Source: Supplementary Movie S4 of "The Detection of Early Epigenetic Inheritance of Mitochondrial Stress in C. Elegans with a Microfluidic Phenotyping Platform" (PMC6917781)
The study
The authors build a PDMS-on-glass chip to culture C. elegans mothers from the L4 stage to adulthood, then image their first embryos and L1 progeny. They use it to study doxycycline-induced mitochondrial stress, mainly with an hsp-6::gfp reporter strain.

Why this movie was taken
It documents the embryo-handling step of the protocol. Brightfield, 4x objective, real-time recording; no fluorescence. Strain and drug condition are not stated for this clip. Each lane has a worm culture chamber (1540 x 2385 µm, 80 µm deep) with rows of constriction filters at both ends: 10 µm wide on the media inlet side, 24 µm on the serpentine side. The serpentine channel carries 25 embryo incubators, each next to a narrow embryo trap. S-medium is supplied in pulses from the media inlet (20 µL at 2.08 µL/s). The first frame shows the chamber, the last the serpentine. No clock is printed. The scale bar reads 0.5 mm, but the stated chamber size suggests it is nearer 0.25 mm.

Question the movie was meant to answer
What happens to the adults and embryos under this flow, and where is each found?

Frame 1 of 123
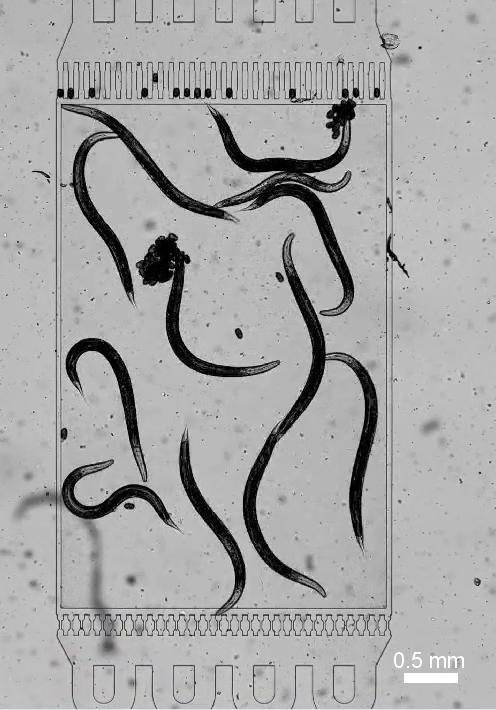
The system is a group of egg-laying *C. elegans* adults confined with their first embryos. A hermaphrodite fertilises oocytes internally and expels shelled embryos through the mid-body vulva. Once laid, embryos cannot move themselves, so only flow or contact with adults relocates them. The experiment will test whether medium pulses separate mothers from offspring: the broad adults should be held back by the filters, while the small, compressible embryos should squeeze through the 24 µm gaps toward the incubators.

About a dozen worms, mostly full-bodied adults, now share the chamber. The pharyngeal end looks pale and rounded, while the intestine and probably retained embryos make the trunk opaque and the tail tapers to a point. One thinner, paler animal may be younger or in poorer condition. Laying is already well under way: several single embryos lie loose, two large clumps touch worms, and more than ten embryos sit in the upper filter, one partway along a slot. That row is therefore probably the serpentine side. One clump is at a tail and the other at a head, so neither marks the vulva; the embryos probably stick together or were gathered there by earlier flow. A still frame cannot show whether flow is on or how vigorously the worms are moving.

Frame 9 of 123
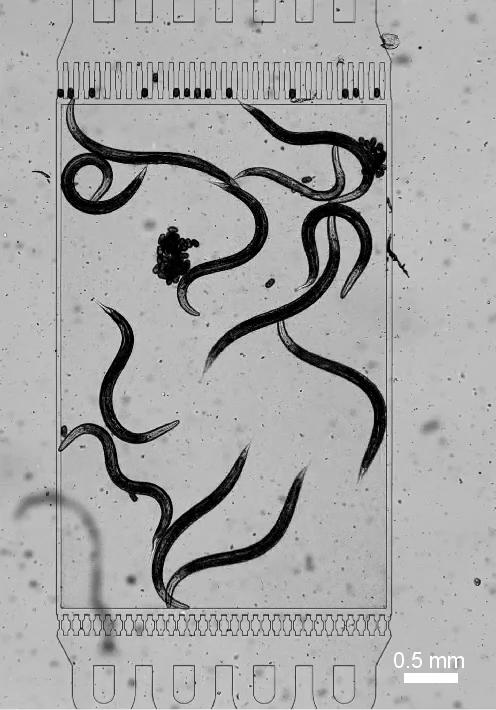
The adults are swimming under their own power, and for now their bodies, not the medium, are moving the embryos. Nearly every worm changes posture: C-shaped bends reverse and some bodies coil. This fits alternating contraction of dorsal and ventral body-wall muscle, which other work attributes to cholinergic excitation with GABAergic cross-inhibition. The thin, pale animal shifts less but bends its head, so it is alive.

The worm whose tail touched the central clump swims clear, and the clump turns slightly but holds together, supporting embryo-to-embryo adhesion. The other clump is displaced along the side wall as its worm's head and neck slide past. Loose embryos make only small, differently directed shifts, and those in the upper filter stay put, so no strong flow is evident. One embryo becomes visible beside the pale worm, probably uncovered by moving bodies; laying was not seen. Two heads press against the lower filter, but neither animal passes through.

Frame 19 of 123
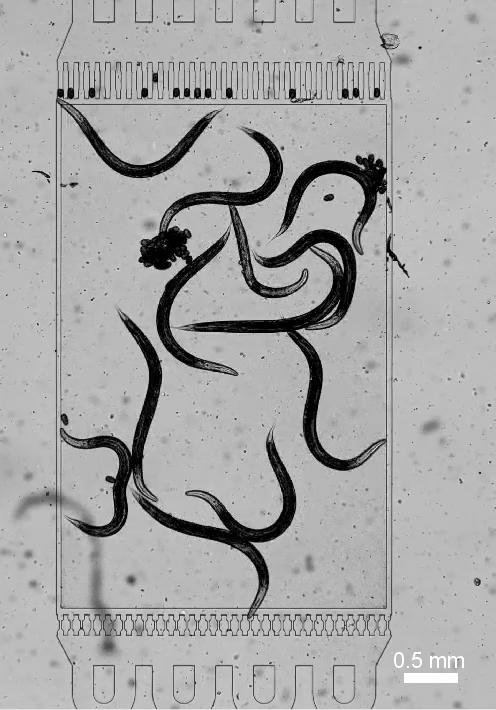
The adults keep thrashing but are still the main movers of the embryos, with no sign of medium flow. Worms stir in place as bends reverse and coils open. Embryos in the upper filter do not advance, while loose ones in the chamber drift in different directions. A further loose embryo shows near the central clump for a time, then is no longer visible; passing bodies probably exposed and hid it, though laying just before cannot be excluded.

The central clump turns by roughly a quarter as a worm brushes past, yet stays whole. The side-wall clump is carried down the wall and back, and it now stays against the same worm about a third of the way along the body. It began at the head tip and reached this region as the neck slid past, so the cuticle probably holds it only loosely, gripping for a while after the worm has slipped forward.

The thin, pale worm shifts from a shallow arc to a hook, partly perhaps pushed by neighbours. Another head probes the lower filter without passing, consistent with those gaps excluding adults.

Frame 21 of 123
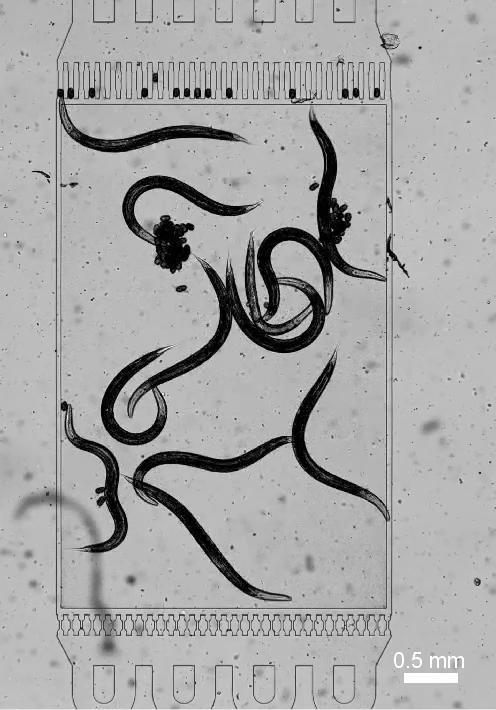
The adults keep swimming, and one may be laying. Beside the mid-body of the worm at the lower side wall, a second embryo joins the one already there. The vulva opens at mid-body, so this is the best candidate so far for egg-laying, when vulval and uterine muscles contract together to push an embryo out. I cannot see it emerge, however, and the moving body may simply have uncovered it.

The side-wall clump travels inward with its worm as the body straightens, and its contact lies a little farther back, approaching mid-body. Travelling together argues for adhesion, but the clump reached this place by slipping back along the cuticle, so its nearness to the vulva does not show that it was laid there. The central clump turns again against a worm's head without breaking up. A loose embryo reappears as a body slides off it, making hiding the likelier explanation for its earlier disappearance.

The worm probing the lower filter has withdrawn, and another head still meets the upper filter without passing. Embryos lodged there have not advanced, so there is still no sign of flow.

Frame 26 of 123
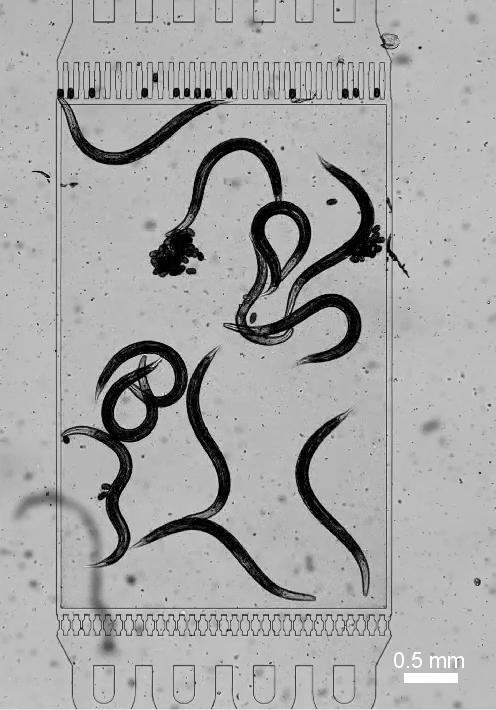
Swimming continues, and the lower-wall worm now gives better evidence for embryos sticking near the vulva than for new laying. Its two embryos stay at mid-body while head and trunk shift, and no third is added. Fresh embryos could be held there by adhesion, but no expulsion is visible.

The side-wall clump stays with its worm as the head sweeps from the wall into the chamber, on the outer side of the bend. Its contact has again moved slightly back, from just ahead of mid-body to about mid-body. The clump therefore clings enough to travel with the worm, but it slips along the cuticle rather than being fixed to one spot.

The central clump is shared and passive. The neighbouring worm withdraws its head, slides its body across and returns, turning the clump without breaking it. A loose embryo ends almost touching it, so swimming may help clumps grow by collision.

Another head pushes an embryo along the opposite wall, and one adult briefly probes the lower filter, then withdraws. Embryos in the upper filter have not advanced, so flow is still not evident.

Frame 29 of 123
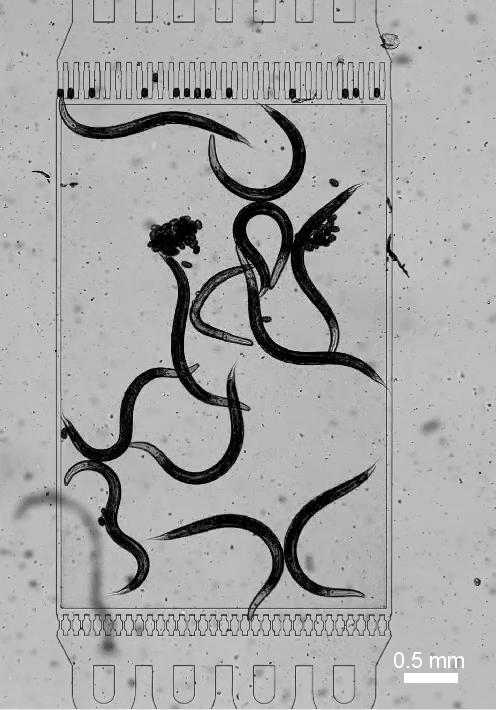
The adults are still swimming, and the central clump now shows that it holds together without a mother. The worm touching it pulls its head away and swims toward the upper filter, leaving the clump free and intact until another worm's tail brushes it. The loose embryo beside it comes close but ends slightly apart, so a near collision need not produce sticking, which weakens my idea that clumps grow that way.

The other clump swings off the side wall with its worm but slips quickly back along it, from about mid-body to roughly 70% of the way from head to tail. The worm is sliding forward through a loosely sticking mass. The clump has now passed the vulval region altogether, so it was probably not anchored at the vulva.

The coiled pair unwinds into open waves, while one neighbour keeps a tight loop, probably sustained bending on one side. Two heads probe the lower filter in turn without passing, and lodged embryos do not advance, so there is still no evident flow.

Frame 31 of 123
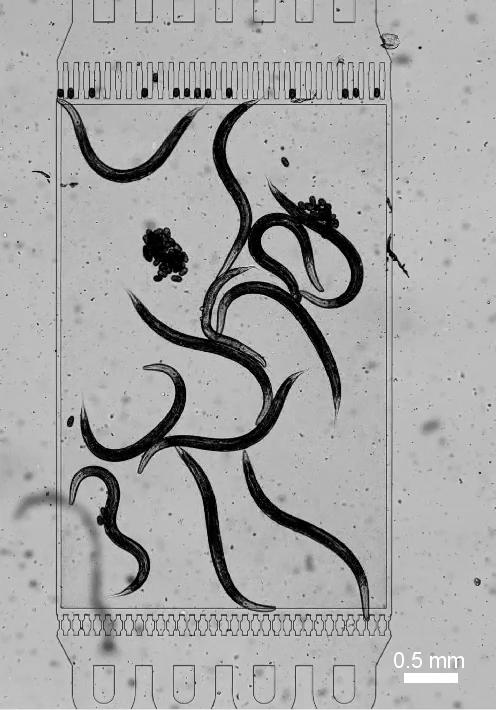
The swimming adults are still doing the sorting, and embryos stay with a body or clump only where they stick. The worm whose tail touched the central clump swims away, leaving it turned but whole. The nearby loose embryo is no longer separate and now probably lies at the clump's edge, which partly revives growth by collision, though touching is not proof of adhesion.

By contrast, one tail sweeps a single embryo toward the upper filter and another leaves an embryo beside the wall, so these contacts push without holding. The other clump follows its worm through a deep bend at the same place, well behind mid-body. This supports attachment but weakens a link to the vulva.

A small bump persists at the pale worm's mid-body, possibly its vulva, which would favour a thin adult over a larva. A head again meets the lower filter without passing, and lodged embryos have not moved, so flow remains undetected.

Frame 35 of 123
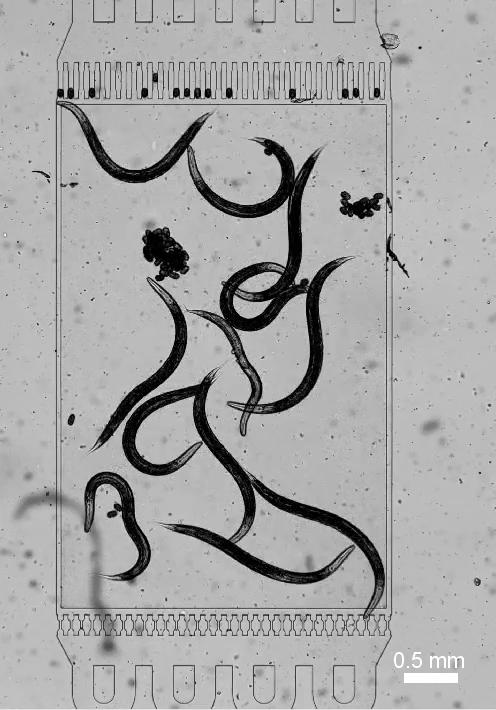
The adults' swimming is now stripping embryos off their bodies, so the attachment I inferred was weak and temporary. The worm carrying the clump near the side wall swings its trunk out of a deep bend; the clump slips back to its tail and is then left free by the wall, looser and apparently smaller. Shear and drag from the moving body probably overcame the adhesion. A few embryos beside the coiled bodies may have come from it, though I cannot trace them.

The lower-wall worm curls its head onto its mid-body embryos, then opens the loop, leaving them slightly apart from the cuticle. Head contact may have dislodged them; no laying is visible. Near the upper filter, a tail meets what is probably the earlier loose embryo.

The central clump stays whole when a head reaches it, and the pale worm keeps its mid-body bump as it straightens, supporting a vulva. Lodged embryos have not advanced, so flow remains undetected.

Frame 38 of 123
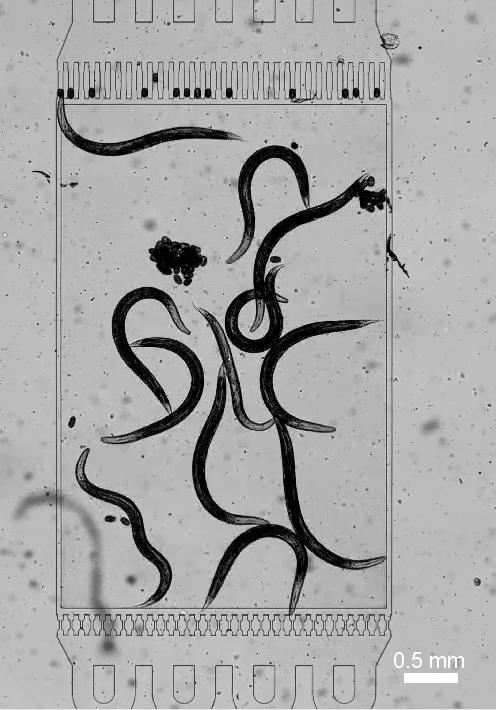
The adults' thrashing keeps turning and herding the embryos, and the two clumps show how differently these contacts can end. One head pushes into the central clump and curls beneath it while a second worm presses its head against the opposite side. Both then withdraw, leaving the clump turned but whole, with a few embryos trailing at its edge, so the embryos' hold on each other survives pressure from two sides. The smaller clump stays beside the side wall, free of any worm, until a passing tail swings against it and crowds it to the wall. Whether it sticks again cannot be told yet.

The lower-wall worm straightens into a wave while its two former companions remain behind and drift apart, confirming that they were not firmly held. Single embryos near two other tails also end free.

A head reaches the upper filter and another the lower, but neither passes. Lodged embryos have not advanced, so flow still appears absent.

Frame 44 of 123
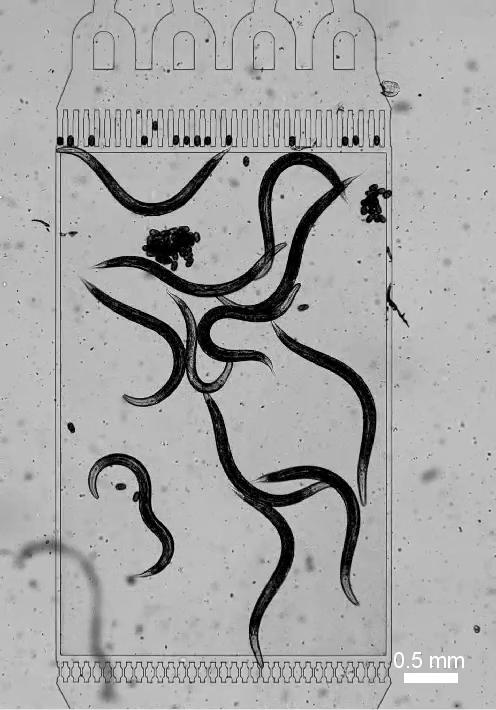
The first good sign of medium flow appears: embryos and adults now drift together toward the upper filter, over and above the local pushing by swimmers. Measured against the chamber, because the view is panning, both clumps, the lone embryo by the opposite wall and the loose one below the filter all end closer to it. The lower-wall worm is most telling: its trunk and tail move as a unit with little change in wave, and its two former companions travel alongside, so it is probably being carried. A gentle start to a pulse from the lower inlet would fit. One embryo beside the coiled bodies does not advance, perhaps shielded by them or touching a surface.

A head and then a trunk press the central clump without breaking it, while the tail at the side clump leaves without it, so no firm attachment formed. Embryos lodged in the slots have not moved; the pressure is probably still too low to squeeze them through. All the adults remain inside.

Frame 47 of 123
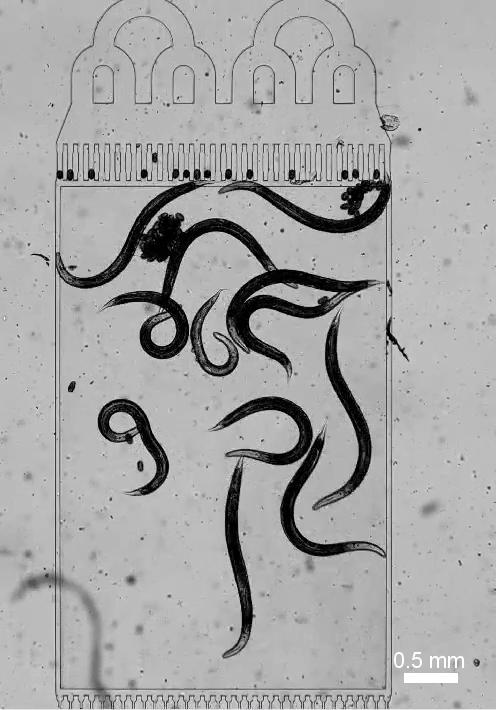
Medium flow now clearly dominates, carrying the whole population toward the upper filter, which separates its passengers by size. Measured against the chamber, the lone wall embryo advances roughly 0.3 mm, and the lower-wall worm travels even further while tightening its head curl, with its two companions still close by. Passive embryos moving this far without contact make swimming alone an unlikely cause. The embryo beside the coiled bodies, my earlier exception, has now advanced too.

The loose embryo below the filter enters a slot mouth and lodges there, the first capture seen here. Other lodged embryos do not move deeper, probably because the eggshell must deform to pass the narrow part. The smaller clump reaches the filter corner whole, where a worm's hind body curves around it; its size and cohesion should hinder entry.

The adults leave the lower filter and crowd upstream of the upper one, still bending actively. A tail and a head meet it, but none passes.

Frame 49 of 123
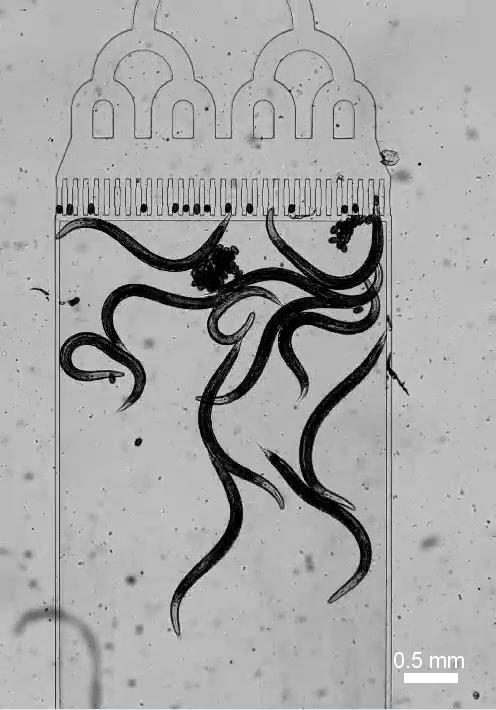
The medium pulse is strengthening and sorts the first embryo out of the chamber. The embryo partway along an upper-filter slot is squeezed through, appears briefly in the channels beyond, then is gone, presumably swept toward the serpentine. The shell probably flexes enough to clear the gap. A second embryo, in the corner slot, moves deeper, with flow or the tail just behind it pushing. The other lodged embryos hold, so resistance differs between slots.

The lone wall embryo travels about 0.55 mm, faster in the second half. The former lower-wall worm outruns one companion embryo while the other stays by its head.

The adults pile up at the filter. A head tip enters a slot mouth, but the wide trunk cannot follow. The rear worms are carried tail-first with heads upstream. Several of them already faced the inlet filter when the flow began, so this posture is at least partly inherited and need not be a response to the current. The central clump shifts sideways between bodies, probably blocked by them, while the corner clump spreads along the filter, perhaps beginning to loosen.

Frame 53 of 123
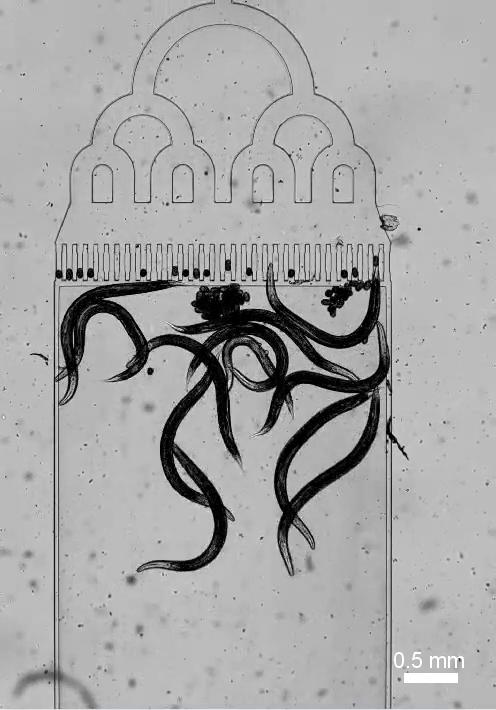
The continuing pulse presses the brood against the upper filter, where the clump's cohesion now decides which embryos can enter. A single embryo that was drifting near the side wall is carried into an empty slot mouth. The central clump, no longer held up by bodies, travels to the filter and lodges whole; it is far too wide for one slot, so its embryos must separate first. A straggler advances about 0.6 mm. One mid-row embryo moves deeper into its slot and the corner embryo edges forward, but none gets through, so the shells still resist.

The adults pack closer. A head tip slides roughly 70 µm into a slot, yet the wider trunk remains behind. The rear worms still bend while drifting tail-first, keeping the heading they had at the start of the pulse. Another worm, its tail beside the filter, turns its head upstream. That single turn is the only hint here of the upstream orientation reported for swimming C. elegans, and crowding against the filter could explain it as well. The pale worm curls into a loop, so it remains active.

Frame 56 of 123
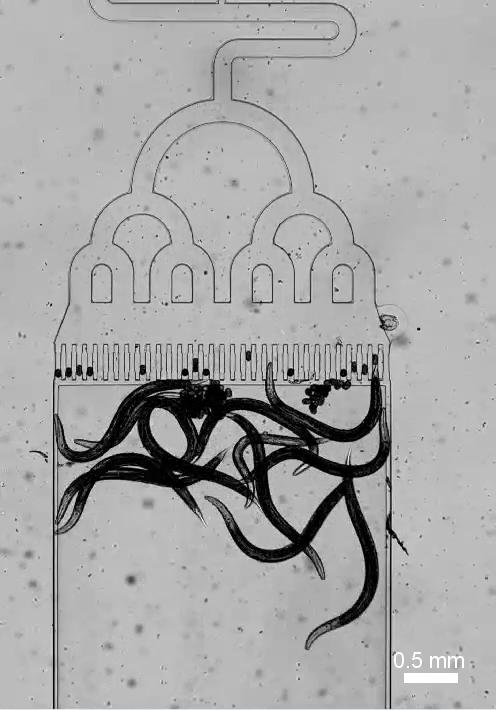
The medium pulse is now driving embryos through the filter, while the adults are held back by their girth. Two embryos in mid-row slots pass through: one goes from slot mouth to exit quickly, and the other was already partway in. One is seen beyond the slots in the branching channel and a blurred streak farther on is probably the other, so both are on their way to the serpentine. Several neighbours move deeper, one about two thirds of the way along, so the shells probably yield as pressure builds, each at its own threshold.

In another mid-row slot a second embryo enters behind one already lodged, and the two then move in end to end. A slot can therefore hold a pair, and the follower may help to push the leader or simply share its pressure. It comes from the edge of the central clump: either a clump member pulled free, or the straggler, which was heading there and is then lost from view.

A single embryo appears beside the corner clump, then lodges in a slot. It may have peeled off the clump or emerged from under a worm. Both clumps slide along the filter largely whole, still too wide to enter.

The adults pack closer, still bending. The head in the slot gains nothing further. Two rear heads swing sideways to the wall, so upstream orientation is loose at best. The pale worm uncurls into a hook.

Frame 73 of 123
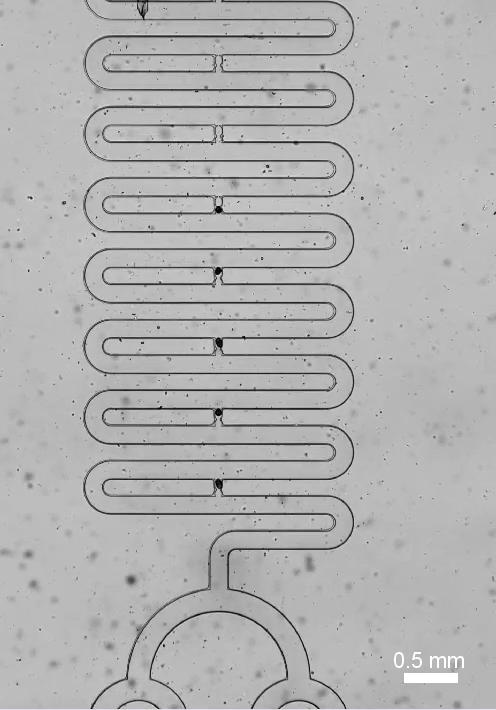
The medium pulse is delivering embryos into the serpentine, while the adults stay behind. About a dozen more embryos clear the filter before it leaves view. The two that shared a slot come out together, still touching, and five other slots empty almost at once, so pressure has risen past most shells' resistance. Three single embryos stay in their slots and both clumps remain. The adults are pressed into a dense layer against the filter, but none is seen to pass.

The first four serpentine sites are already filled when they come into view. The fifth is seen empty, then holds an embryo one frame later, so capture during this pulse is certain there. The first two could have been loaded before this clip. Yet far more embryos have left the filter than these five sites hold, and the next sites are empty with no embryo seen in transit there. Many must have been swept past open traps, which argues against strict filling in order.

Trapping also has a second step. The third embryo, then the fourth, slips from the open mouth of its trap through a narrow neck into the incubator pocket on the far side, whereas the fifth remains at the mouth. Pressure probably squeezes the flexible shell through the neck, as at the filter.

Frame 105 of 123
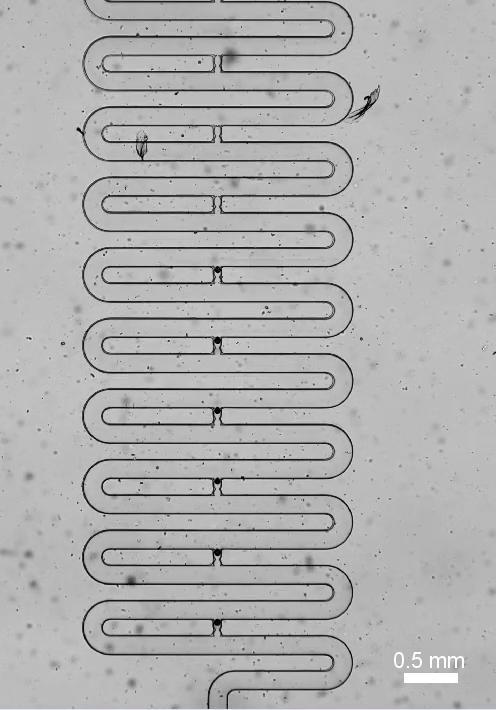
The medium is still loading the serpentine, but not in strict order. An embryo waits at the mouth of the tenth trap, at the far edge of the view, while the sixth to ninth traps are empty; soon afterwards it is gone from the mouth, probably pushed into its incubator. Only then does a sixth embryo arrive, at the trap just past the five already held. Embryos can therefore pass several vacant traps. The embryo last seen in the branches may be the one at the tenth trap. The newcomer more likely left the filter later, because earlier embryos crossed to the serpentine within a few frames.

Embryos move from trap mouth to incubator at their own pace. The sixth crosses about eight frames after arriving, while the fifth, which came much earlier, is still waiting; the fifth follows only after more than thirty. Crossing therefore depends on more than arrival order, perhaps on how each egg is turned and how tightly its shell fits the neck. The first embryo, at first elongated in its incubator, becomes round, probably by turning end-on as it settles. Its late movement weakens my suggestion that it was loaded before the clip.

None of the six is then lost. No adult is seen in the serpentine, consistent with exclusion by the filters.

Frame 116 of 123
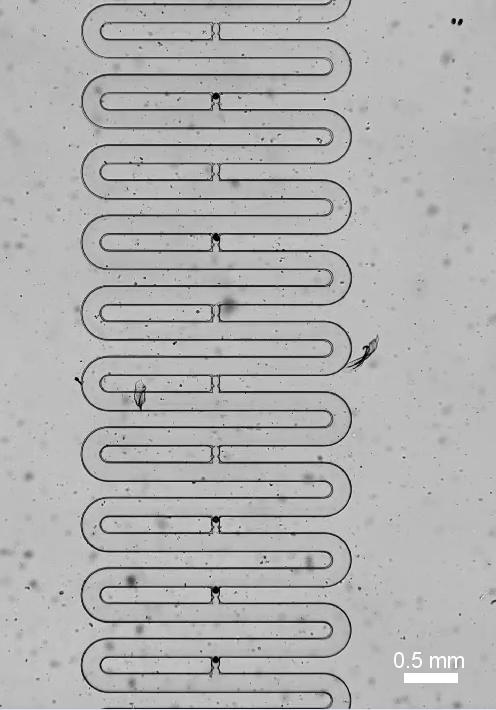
The serpentine holds two more embryos farther downstream, at the tenth and twelfth sites, while the seventh to ninth and the eleventh are empty. The tenth-site embryo now lies in its incubator, which fits the one seen earlier waiting at that trap's mouth: it has made the same squeeze as the others. It was in place before the sixth trap filled, so vacant traps were bypassed on the way. The most likely reason is that an embryo stays in the main stream around the bend and misses the side opening, since the far exit of each incubator looks too narrow for a shell to be pushed straight through. Neither route was seen. The twelfth-site embryo is already seated when it comes into view, so it could have arrived during this pulse or been loaded earlier.

Both rest at the far end of their sites, like the first six. The tenth-site embryo keeps a slightly oblique, elongated outline, suggesting that embryos need not settle end-on. Embryos stay put while in view, none passes through the loops, and no adult appears, consistent with loading being nearly over.

